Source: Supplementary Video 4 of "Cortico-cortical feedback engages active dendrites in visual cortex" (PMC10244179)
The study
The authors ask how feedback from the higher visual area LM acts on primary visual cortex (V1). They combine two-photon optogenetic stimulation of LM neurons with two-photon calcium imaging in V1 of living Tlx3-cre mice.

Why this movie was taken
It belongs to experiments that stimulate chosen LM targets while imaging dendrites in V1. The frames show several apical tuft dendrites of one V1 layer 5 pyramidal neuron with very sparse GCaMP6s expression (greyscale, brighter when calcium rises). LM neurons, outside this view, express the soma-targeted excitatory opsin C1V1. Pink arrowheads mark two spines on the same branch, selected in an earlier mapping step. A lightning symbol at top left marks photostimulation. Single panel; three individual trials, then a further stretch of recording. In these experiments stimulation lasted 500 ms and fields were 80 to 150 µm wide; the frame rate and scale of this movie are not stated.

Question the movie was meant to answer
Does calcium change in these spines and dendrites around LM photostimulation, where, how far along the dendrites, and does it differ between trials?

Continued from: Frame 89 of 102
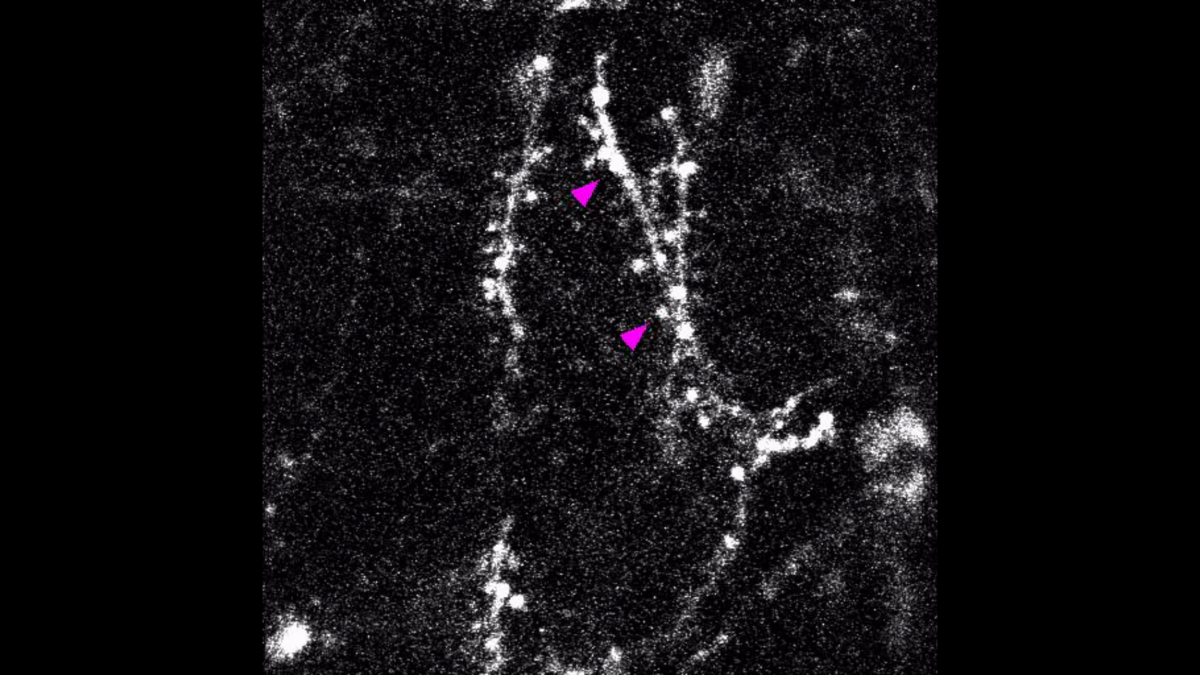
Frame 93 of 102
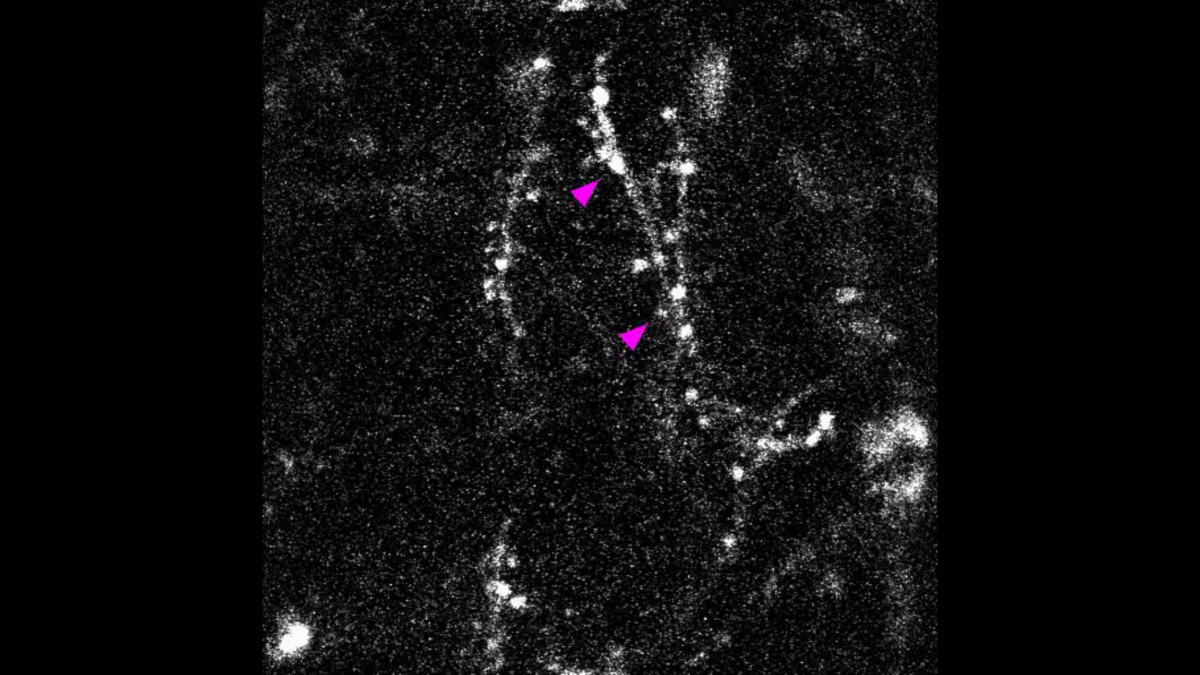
The layer 5 tuft is still clearing calcium over these four frames, steadily and in every branch, with no new event. The thick side segment finally drops below the display limit and breaks into spots, so saturation probably explains much of its apparent persistence. The neighbouring and curved dendrites thin to grainy traces. The lower marked spine dims to a faint spot, while nearby round heads stay bright. The large patches and the punctum between the marked spines hold steady, so focus loss is a poor explanation.

The shaft near the upper marked spine is again among the last to fade, now after a tuft-wide event. Slow clearance there therefore says little about where an event began: greater thickness, more indicator or better focus could prolong the signal in both cases. Trial three's onset at that spine, and the neighbouring branches' failure to join it, remain the better evidence for a local event.

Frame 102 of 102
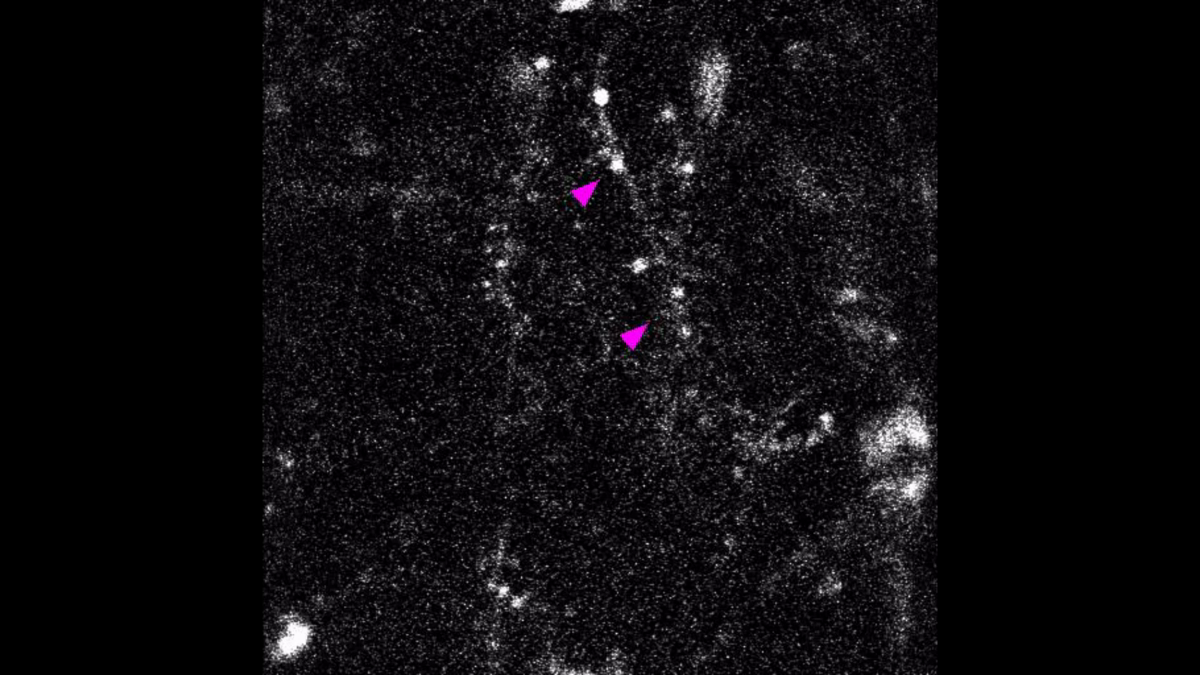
The layer 5 tuft is nearing rest as the recording ends, with no second calcium event. Shafts lose signal gradually in every branch: the stretch between the marked spines fades into background, the neighbouring and curved dendrites become sparse puncta, and the lower marked spine returns to its resting level. The upper spine and the round head beyond it remain bright, though weaker shaft between them shows that this segment is clearing too. The steady punctum between the marked spines again argues against focus loss.

The lower spine takes more than twenty frames to clear this event, against about five to ten after the stimulations, probably because far more calcium entered and GCaMP6s unbinds slowly. The movie shows only that no stimulation was marked, so the event's trigger is unknown.

Across the movie, LM stimulation was followed by calcium largely confined to the spines in two trials and by additional spread along their branch in the third. The unmarked event shows what whole-tuft recruitment looks like, and the neighbouring branches that joined it had stayed at rest in the third trial, supporting a local third response.

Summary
The tuft of this V1 layer 5 pyramidal neuron receives superficial input, probably including LM axons. Synaptic calcium can stay within single spines, while dendritic spikes can recruit a branch or the whole tuft. Times are frame numbers because the frame rate is not stated.

Calcium was low at frame 1. Photostimulation was marked at frames 13–17, 28–32 and 58–62, with stimulation haze strong from frames 15, 30 and 60. In trial one both marked spines rose from frame 15 and were clear by 17, with no filling of the shaft between them. Trial two repeated this by frame 32. Trial three began at the upper spine (59–60), but over frames 61–63 calcium also filled the shaft to just past the lower spine, along with several unmarked spines, while neighbouring branches stayed at rest. It then receded toward the upper spine through frame 76.

At frames 78–80, with no stimulation marked, every visible branch filled and saturated, probably through back-propagating spikes or a dendritic plateau. Pumps, buffers and slow GCaMP6s unbinding probably set the decline, which left the tuft nearly at rest by frame 102.

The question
The movie largely answers it. Calcium rose at both marked spines with all three stimulations, starting at about the first strongly hazy frame. It stayed largely local in trials one and two, then in trial three spread along about half the field's width of one branch, roughly 40–75 µm if this field lies within the stated range. So trials differed. The event at 78–80 recruited the neighbouring branches that had stayed flat in trial three, so trial three was local. Branch-specific transients are rare in V1 layer 5 tufts, under 3% in one study (PMC6974354).

Three trials without an unstimulated comparison cannot prove causation or a direct LM synapse. Stimulation haze, slow focus drift and the missing frame rate and scale limit timing and distance. No abrupt break between trials is evident, but gaps cannot be excluded. The upper spot overlaps the shaft outlined at frame 80, so spine and adjacent shaft calcium are not fully separable. Other thin processes brighten and fade on their own schedules, some before a mark, and are probably axons of other labelled cells.

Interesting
1. An unmarked round head beyond the upper spine brightens between frames 33 and 50, before trial three, and rises further with the branch at 61–63. Input there may have primed the branch, so that the same LM stimulation now triggered a branch event. Confidence is low: the focal plane may have drifted, and the spot could be a shaft swelling. Pairing LM stimulation with glutamate uncaging there, with and without NMDA receptor block, would test this.

2. The upper spine is brighter and clears more slowly than the lower in every trial. It may have a stronger synapse or simply more indicator. The slower clearance is fairly certain, but the amounts of calcium cannot be ranked: the upper spot starts brighter and hits the display limit, and relative to rest the lower gains at least as much on the display. A calcium-insensitive fill, unclipped data and single-spine uncaging would separate these.

3. The same tuft shows spine-confined, branch-level and tuft-wide calcium within one recording. LM input may engage a branch without the soma firing. The tuft-wide event is certain, but its trigger is unknown and the soma's role was not recorded, although tuft events in V1 layer 5 cells almost always have a somatic counterpart (PMC6974354). Simultaneous somatic voltage recording and fast tuft imaging would show whether spikes precede each event.

